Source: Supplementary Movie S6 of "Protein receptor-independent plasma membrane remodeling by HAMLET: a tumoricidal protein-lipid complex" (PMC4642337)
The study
HAMLET is a complex of partially unfolded human alpha-lactalbumin and oleic acid that kills tumour cells. The authors add it to protein-free model membranes, tumour cells and healthy cells, and test how it interacts with their membranes.

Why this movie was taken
It is one of three movies (S5 to S7) following the protein part of HAMLET on a giant unilamellar vesicle. There are no cells. The vesicle is made of the phospholipid POPC with a green lipid dye (Oregon Green 488 DHPE). HAMLET, about 30 µM, carries Alexa Fluor 568 on its protein (red) and is added to the outside solution. Yellow means both signals overlap. Vesicles are made in sucrose. Single panel, spinning disk confocal, an equatorial view. 119 frames; the frame interval is not given. The white bar has no printed length; the related figure panels use 20 or 60 µm, so the scale is unsure. How S5, S6 and S7 differ is not stated.

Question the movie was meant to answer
Where does the labelled protein go relative to the lipid, and does the vesicle change over time?

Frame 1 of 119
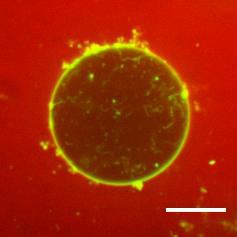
The system is a single closed POPC bilayer, fluid and free of protein, enclosing sucrose. A membrane like this normally reseals small defects, lets lipids diffuse sideways and blocks a folded 14 kDa protein, so any change in shape or permeability must come from lipid physics, osmotic balance or what HAMLET adds. HAMLET brings partially unfolded alpha-lactalbumin, which can insert hydrophobic segments, and oleic acid, which can enter the leaflets and add area. The experiment asks whether the protein stays outside, binds the bilayer or crosses it; in earlier work on phosphatidylcholine vesicles it bound the membrane with little signal inside (PMC2826418).

HAMLET is already present: its labelled protein fills the bath, while the lumen shows about 60% of the bath's displayed signal, so the membrane is still largely a barrier. The lumen signal could be some entry or out-of-focus bath light. At the rim, protein signal rises about 15% above the adjacent bath, more than bath blur alone can give, which suggests modest binding, although colour bleed from the lipid dye may add to it. Overlap is clearest in clumps on the outer surface, probably protein-lipid aggregates. The vesicle remains round, yet its interior holds lipid-containing puncta and fine threads, some reaching the rim, consistent with inward tubules and small vesicles. Without a frame before addition, I cannot say whether HAMLET made these or they formed during vesicle preparation.

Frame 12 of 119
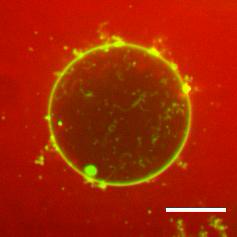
Something has begun to change in or around the vesicle: HAMLET protein signal now forms a diffuse crescent inside the rim, along the whole upper half of the lumen, while the lower edge stays as sharp as before. Luminal protein was low and steady through frame 11, so there was no continuous leak. The crescent has recovered roughly a third of the difference between lumen and bath, and it fades toward the centre within about a third of the radius. Real entry would mean one or more openings in the upper bilayer, caught before a small protein could even out by diffusion. Its breadth argues against one small pore, and the lipid rim still looks continuous.

Entry is not the only reading. In another movie of this study (S7), the lumen's edge blurred in the protein channel while the lipid ring stayed sharp, because focus was moving, and the vesicle proved intact. There the blur ran all round the ring, so the one-sided crescent here fits that explanation less well, but movement of the vesicle between the two exposures could also produce it.

Protein-lipid aggregates lie over the affected arc. They could strain the bilayer, but osmotic tension could also open a pore; the radius has grown by only 1 to 2%, close to measurement uncertainty. Inner threads and puncta keep moving, so they are mobile membrane. The large lipid-rich body near the lower rim is probably drifting through focus rather than newly formed.

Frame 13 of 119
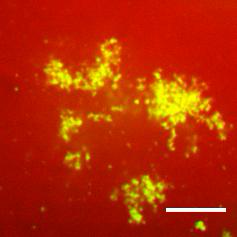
The closed bilayer is gone from view: within one frame interval it is replaced by separate clusters of granular lipid that also carry HAMLET protein. The vesicle has probably ruptured and collapsed. The protein-poor lumen has nearly gone too, with protein signal close to bath level and a faint lipid haze near the centre. If this is rupture, the crescent at frame 12 was probably an early sign of failure; a pore can reseal in plain POPC, but one that keeps growing under tension would open the vesicle. In another movie of this study (S8, treatment not given here) a vesicle shrinks into a granular cluster within about ten seconds while its neighbours stay round, so such a conversion is possible.

The clusters probably combine collapsed bilayer, inner membrane threads and aggregates already on the surface, held together by protein and oleic acid. More than a quarter of the clustered area lies outside the vesicle's former outline, reaching about 1.5 radii from its centre, so the outlying clusters cannot be sitting on the pole of a vesicle that size. An abrupt focus shift could instead show aggregates on the chamber floor, with an intact vesicle out of focus as the haze; S7 shows that refocusing can make both rim and dark lumen disappear. Osmotic stress remains possible, and the interval is unknown, so neither trigger nor speed can be given.

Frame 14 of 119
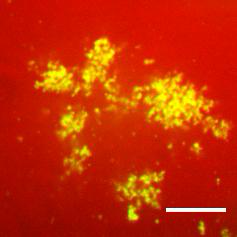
The lipid-protein material remains as loose, mobile clusters, and no closed bilayer has returned. Protein signal between the clusters is close to bath level, so this plane holds no resealed, protein-poor compartment; that fits rupture, but would also be expected if an intact vesicle lay well out of focus. The clusters shift and change shape separately: the two upper-left ones have largely come apart, the large right one looks looser and more granular, and a string of granules now links it toward the upper middle cluster. That suggests small lipid-protein particles weakly joined, perhaps by unfolded protein and oleic acid, and jostled by thermal motion or flow. Some links may simply have moved into focus.

All the clusters carry both lipid and protein, so HAMLET protein stays with this lipid after the rim disappears. They also keep roughly their earlier arrangement and have not scattered, and the faint central haze persists. Aggregates resting on the chamber floor near an out-of-focus vesicle would look similar, so that alternative remains open.

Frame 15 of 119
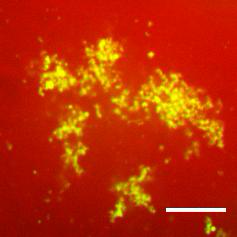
The lipid-protein clusters are rearranging without dispersing, and no closed bilayer or protein-poor lumen has reappeared in this plane. The lower cluster opens from a compact, looped patch into a branched shape with thin arms, the two left-hand clusters now nearly touch, and the large right-hand cluster has drawn close to its small neighbour. Contacts are therefore both loosening and forming, which suggests flexible strings of weakly attached granules rather than rigid precipitate or steady breakup.

Isolated particles around them change position or leave focus between frames, while the clusters keep their overall arrangement. Something must hold the granules together or anchor them: perhaps unfolded protein and oleic acid bridging lipid, or loose attachment to the chamber floor. Floor attachment fits either a vesicle that burst onto it or older aggregates seen after a focus shift, so rupture remains probable but unproven. Lipid and HAMLET protein signals still overlap in every cluster, with no visible separation of the two.

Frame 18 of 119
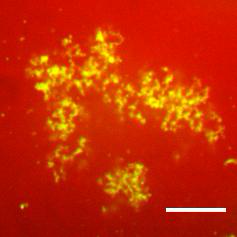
The lipid-protein clusters are changing into open networks while remaining in the same region, so their granules appear joined by flexible links rather than fused into a solid. The large right-hand cluster opens into strands with gaps between them, and the left-hand cluster forms a ring by frame 17 that is partly filled at frame 18. The two upper-left clusters join, and a thin loop extends from the upper one. The lower cluster instead draws its arms into a compact mesh, so there is no overall trend toward dispersal. Lipid and HAMLET protein still overlap throughout.

Free particles come and go between frames, but the clusters persist, suggesting a shared support such as the chamber floor. The outer clusters lie beyond the former outline, so they are not aggregates on the pole of an intact vesicle, although the faint lipid haze between the clusters could still be membrane out of focus. Protein near bath level here does not by itself show that the lumen has filled. Rupture fits the sudden appearance of so much granular lipid; a change of plane is not excluded.

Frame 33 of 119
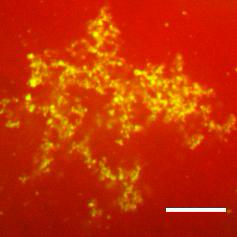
The separate lipid-protein clusters are joining into one open, branched network, so granules are still gaining and losing contacts instead of dispersing. The middle string and large right-hand cluster merge first, and finer granules spread into the central gap. The dense upper-left patches thin into small granules, leaving a few bright pieces at the edge. The lower cluster stays compact through frame 25, then unravels, and by frame 33 a chain of its granules reaches toward the left-hand arms. This looks like weak, reversible sticking among small lipid particles, perhaps bridged by unfolded protein and oleic acid, though material settling into focus could add to it.

Lipid and HAMLET protein remain together throughout. The fine granules look more dominated by protein than the earlier dense patches, but mainly because their lipid signal is weaker over the same protein-filled bath; the protein excess that accompanies each unit of lipid stays about the same, so this is not evidence of further binding. The spreading, irregular arms trace no round outline and reach beyond the old one, which favours collapsed membrane or floor-bound aggregates over material on a vesicle's surface.

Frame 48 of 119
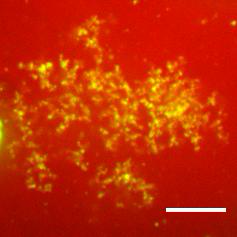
The lipid-protein granules keep exchanging neighbours, and the network becomes more evenly spread and fine-grained, with fragmenting outer arms. The central gap seen at frame 33 fills by about frame 38, and the middle granules stay joined to the right-hand mass. The lower cluster loses its chain to the left-hand arms by frame 38, nearly regains it at frame 41, then stays apart. The upper arm detaches around frame 43, and by frame 48 a sparse chain reaches back toward it. Contacts therefore still break and form, as expected for weak sticking, perhaps through unfolded protein and oleic acid.

The granules stay sharp across a wide area, suggesting confinement to a nearly flat surface, probably the chamber floor. Lipid and HAMLET protein remain together in the granules. A bright, lipid-rich body enters at the left margin: a lipid haze precedes it from about frame 34, and at frames 36 and 37 it shows a smooth, sharply curved edge before withdrawing to a blurred glow. Its smooth outline and weak protein signal suggest a neighbouring vesicle or lipid mass drifting past, not a product of this network.

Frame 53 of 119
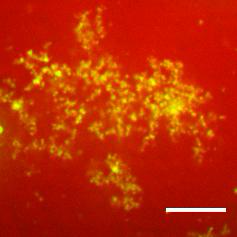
The lipid-protein granules are mostly trading neighbours, with little net spreading or dispersal. The middle and right-hand masses pull partly apart around frame 50, then reconnect by frame 52, so the links between them seem weak and reversible, and gaps keep opening and closing between chains of discrete granules. A dense core in the right-hand mass persists while its edge rearranges, probably because granules there are more crowded or stacked and have more contacts to break.

The sparse chain toward the upper arm does not hold, and that arm remains separate. The lower cluster folds from open arms into a tighter patch, while the lower-left arm thins and a granule chain now lies higher up; its material may have shifted or left focus. The lipid-rich body at the left margin recedes, supporting a drifting neighbour. Lipid and HAMLET protein still travel together, with no closed bilayer in this plane; ruptured membrane and a changed focal plane both remain possible.

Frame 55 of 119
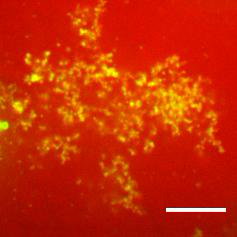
The lipid-protein granules are still making and breaking contacts without dispersing. At the upper left, bright granules line up into a nearly continuous chain at frame 54, then separate into shorter pieces by frame 55. Below them, a loose strand gathers into a patch, while the lower-left granules form a separate branched cluster. The dense core of the right-hand mass, still compact at frame 54, loosens into a broader patch, so crowding slows rearrangement there but does not fix the granules in place. The lower cluster opens into a thin arm. These opposite changes side by side fit weak links under thermal motion or flow better than a directed contraction.

The lipid-rich body at the left margin is prominent again, so its earlier retreat was temporary. It stays compact, with little protein signal relative to lipid, whereas the granules carry both; HAMLET protein is therefore not equally associated with all lipid here, though very bright lipid dye could mask some protein. No closed rim returns, so rupture remains unproven.

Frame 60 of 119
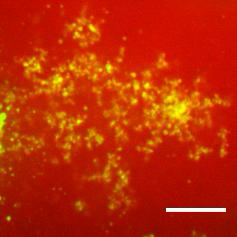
The lipid-protein granules keep swapping neighbours, but the right-hand mass now holds a denser centre: its core tightens again at frame 56 and stays bright through frame 60 while the surrounding strands reshape. Its loosening at frame 55 was therefore brief. Granules there are probably crowded or stacked, with more contacts to hold them, although a small focus change could add brightness.

The upper arm draws in its thin strands, curls into a granular ring by frame 59, then partly fills. Protein signal inside the ring stays near bath level, so this looks like a flexible chain closing on itself rather than a resealed vesicle. The lower cluster branches and separates into looser pieces, so there is still no uniform contraction.

At the left margin the lipid-rich body recedes, then returns elongated at frame 60 with small lipid-rich particles nearby. It is not simply one compact body, as I described it; these particles may be neighbouring vesicles or fragments drifting in, with relatively little HAMLET protein signal.

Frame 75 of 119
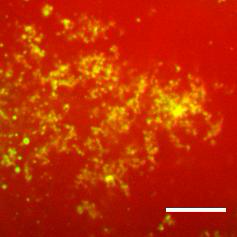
The lipid-protein granules still trade neighbours, but one site stays put: the dense core of the right-hand mass keeps its place through frame 75 while the strands around it reshape. That suggests the core is anchored, or crowded enough that its many contacts rarely all break at once. The lower cluster is far looser. It opens into an arc, forms a wide granular loop at frame 70, gathers around a new compact bright spot by frame 73, and by frame 75 granules bridge it to the middle mass. The upper arm's ring breaks apart and its pieces spread sideways.

The elongated lipid-rich body leaves the left margin, while small round lipid-rich particles appear nearby. Some show a bright rim around a dimmer centre at frames 65 to 67, so they are probably small closed vesicles, as I suspected. A larger rimmed body appears beside the upper arm at frame 66 and is still in that area at frame 75; it is probably another vesicle, with a protein signal closer to that of the granules. The weaker HAMLET protein signal of the small bodies suggests that not all membrane here has become granular, perhaps because they arrived later or are under less tension. Fate of the original vesicle remains unresolved.

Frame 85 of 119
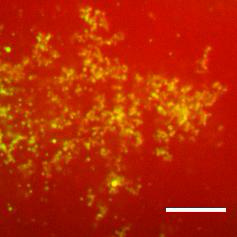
The lipid-protein granules are still trading neighbours around a few persistent sites. The dense core of the right-hand mass stays compact through frame 83, then loosens by frame 85 without moving far, so crowding with many weak contacts explains it better than the fixed anchor I suggested, though a slight focus change could also dim it. A compact bright spot in the lower cluster persists even longer, while the granules around it leave. At frame 80 an arc of granules connects it toward the middle mass; by frame 83 that link is broken, and at frame 85 the cluster is a small, nearly isolated patch. The middle mass gathers into a bright patch by frame 82, then opens again.

At the left margin, round lipid-rich particles are numerous around frames 77 to 78. By frame 85 lipid-rich material there includes short branched chains, perhaps vesicles sticking together or new aggregates drifting in; I cannot follow any one particle through that change. Lipid and HAMLET protein remain together in the main network, and no closed rim returns.

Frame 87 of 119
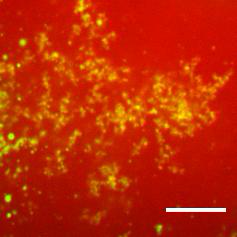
The lipid-protein granules reconnect around the right-hand mass. An isolated arm above it joins by a thin chain at frame 86, then partly breaks up. The gap separating the middle mass stays open through frame 86 and is bridged by granules at frame 87. The dense core brightens again almost where it was, so its loosening at frame 85 was brief, and crowding with many weak contacts still explains it.

The compact spot in the lower cluster, which I treated as a persistent site, holds through frame 86 but by frame 87 is less distinct within a broader, lobed patch. It has either spread or been joined by arriving granules; defocus could also dim it.

At the left margin, round lipid-rich bodies with weak HAMLET protein signal drift beside a branched chain, one showing a dimmer centre. They are probably closed vesicles. Round and branched forms coexist, but no conversion between them is visible, and the original vesicle's fate stays unresolved.

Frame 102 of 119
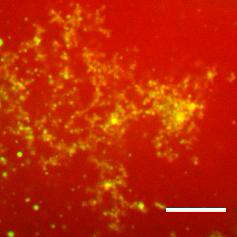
The lipid-protein granules are still trading neighbours, but they now gather around three compact sites instead of one. The right-hand core persists and ends dense and bright. A compact spot is distinct in the lower cluster from frame 92 through frame 102, so its fading at frame 87 was brief, or a new spot formed there. Another sharpens in the middle mass by frame 97 and is brightest at frame 102. Granules with many neighbours probably escape less easily, which would favour local compaction, although stacking or focus could add brightness.

The strands between these sites stay flexible. The lower cluster reaches toward the middle mass around frames 95 to 97, then that link thins while thin arms extend away from it. On the left, chains rearrange around open gaps where protein signal stays close to the nearby bath, so these loops are not resealed vesicles.

Lipid-rich clumps at the left margin, prominent at frame 95, are sparser by frame 102, while a few round bodies remain. Whether the clumps joined the network or drifted away is unclear.

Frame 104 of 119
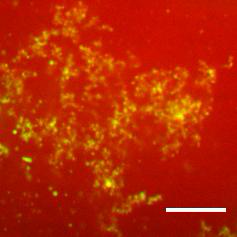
The lipid-protein granules are still trading neighbours, and one of the three compact sites has already loosened. The middle-mass spot dims at frame 103 and by frame 104 is only a small bright granule in an open strand, so I was wrong to suggest that the network was settling around three sites. The right-hand core and lower spot stay in place, although the right-hand mass spreads upward into a loose, looped patch. Crowding may slow escape, but it does not lock granules in; a slight focus shift could account for some dimming.

Thin links give way first. The curved strand through the centre breaks into separate granules, and the lower cluster's arms regroup as a chain detached from its spot.

A round, lipid-rich body, probably a small vesicle, appears among the left-hand granules at frame 103 and remains separate at frame 104. Nearby granules at the network's left edge also look relatively lipid-rich. Incoming vesicles might be sticking there, but I see no merger, and no closed rim returns.

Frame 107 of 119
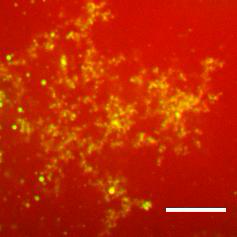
The lipid-protein granules are redistributing between crowded sites. The middle mass gathers into a broad patch at frame 106, briefly nearing the right-hand mass, and by frame 107 draws in around a bright spot close to its earlier one. Meanwhile the right-hand core, compact through frame 105, loosens into a wider patch. These opposite changes argue against a single focus shift and fit weak, reversible crowding, so the middle site's loosening at frame 104 was brief, though still no site is permanent. The lower spot blurs at frame 106 and is sharp again at frame 107, probably moving slightly out of focus.

The lower cluster's contact with the network above thins to a sparse, broken chain of granules, while its outlying chain shortens into a lipid-rich clump, joined to it by a thin strand at frame 107.

Several round, lipid-rich bodies, probably small vesicles, now sit separately among the left-hand granules. Their weak HAMLET protein signal and lack of visible merger suggest that mere proximity does not quickly make membrane granular.

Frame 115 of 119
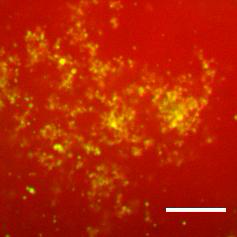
The lipid-protein granules keep exchanging neighbours, but two crowded sites hold while the third is lost. The right-hand mass loosens, sends a granular loop from its upper edge at frame 112, spreads again by frame 114, then gathers into a dense, rounded patch at frame 115. The middle mass keeps a bright core, stretched at frames 111 and 112 and compact again afterwards. Crowding probably slows escape there while outer links keep breaking.

The lower cluster's bright spot appears last at frame 110, as a round particle, and is absent from frame 111 as the cluster opens into a loop and then loose granules. I called it a compact crowded site, but its sharp round form and abrupt loss suggest one compact particle that left or moved out of focus. It carried at least as much HAMLET protein relative to lipid as the granules around it, so it was probably a dense protein-lipid aggregate rather than one of the lipid-rich vesicles.

Round lipid-rich bodies, probably vesicles, still come and go at the lower left. Brighter lumps now lie among the left-hand granules, perhaps stuck there, though I see no merger. No closed rim returns.

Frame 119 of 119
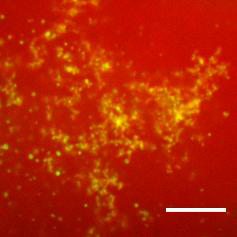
The lipid-protein granules end the movie still trading neighbours around two persistent crowded sites. The middle core stays bright throughout while the strands around it open and close. The right-hand mass loosens from its rounded patch, and the chain above it becomes a broad branched arm joined to it by frame 119. The lower cluster stretches into strands at frame 118, then partly regathers. The network's overall spread has barely changed since frame 13, so weak, reversible sticking still explains this better than directed spreading or contraction. Its lipid signal has meanwhile fallen by nearly half, gradually, while the protein excess in the granules has held up better. Bleaching of the lipid dye would do this, although loss of lipid from the plane could contribute.

The bright left-hand lumps I thought might be stuck shift or fade, and the lower one is no longer distinct at frame 119, so durable attachment looks unlikely. Round lipid-rich bodies, probably vesicles, still pass with weak HAMLET protein signal.

HAMLET protein thus remains with the granular lipid to the end. No round outline has returned since frame 13, which makes rupture more likely than a brief focus shift. A lasting change of plane, toward aggregates on the chamber floor, is not excluded, and without a HAMLET-free control the cause stays unproven.

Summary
A giant POPC vesicle is a closed fluid bilayer that should exclude protein. HAMLET brings partially unfolded alpha-lactalbumin and oleic acid, both of which can associate with lipid. At frame 1 HAMLET protein already fills the bath and overlaps lipid at the rim and, more clearly, in clumps on the outer surface, while the lumen is dimmer and holds mobile lipid threads and puncta. The barrier held through frame 11. At frame 12 a crescent of protein signal lay inside the whole upper rim, which may be entry or the vesicle starting to move out of plane. By frame 13 the rim and protein-poor lumen were gone, replaced by granular clusters carrying lipid and protein, probably after rupture. From frames 14 to 38 the clusters loosened and joined into an open network. Its granules then kept swapping neighbours to frame 119, with denser sites in the right-hand and middle masses and little net spreading, probably through weak, reversible sticking. The network's lipid signal fell gradually by nearly half, as dye bleaching would cause. The frame interval is unknown, so no rates can be given.

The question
The movie answers this partly. HAMLET protein overlaps lipid at the rim, about 15% above the adjacent bath, and in surface clumps (frame 1), and stays with granular lipid from frame 13 to frame 119. Bath blur alone cannot explain the rim signal, but colour bleed might add to it; clumps and granules are more convincing. Overlap cannot distinguish insertion from surface binding. Entry into the lumen at frame 12 is possible, not shown.

The view clearly changes: the closed outline vanishes between frames 12 and 13 and never returns. More than a quarter of the clustered area lies outside the former outline, so this is not simply the pole of an intact vesicle. The sudden appearance of so much granular lipid and the lasting absence of a rim favour rupture. A change of plane to aggregates on the chamber floor is not excluded, since refocusing in S7 made an intact vesicle disappear in a similar way. Without a HAMLET-free control, osmotic or mechanical causes remain possible; in earlier work neither oleic acid alone nor the protein without it visibly altered such vesicles (PMC2826418).

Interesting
First, protein signal rose inside the upper rim, beneath surface aggregates, one frame before the outline was lost. Aggregates might strain the bilayer and nucleate pores, but movement between the two exposures could mimic this. Confidence is low, from one event. Fast z-stacks of many vesicles, with both channels taken together and an inert dye outside at matched osmolarity, could test whether leaks start at aggregates.

Second, the granules stayed together yet kept exchanging neighbours, and the middle and right-hand sites dimmed and re-formed. Unfolded protein and oleic acid may bridge lipid particles weakly. Confidence in the exchange is moderate, and in bridging low. Photobleaching recovery, and separate tests of oleic acid and of protein without it, could show what holds them.

Third, round lipid-rich bodies, probably small vesicles, carried less HAMLET protein signal than the granules (frames 65 to 119), roughly two-thirds as much for the same lipid, with wide overlap. They may have arrived later, be under less tension or bind less protein. Confidence is low to moderate, because bright lipid dye could mask protein. Single-channel intensity ratios, tracked by vesicle size and exposure time, would test this.

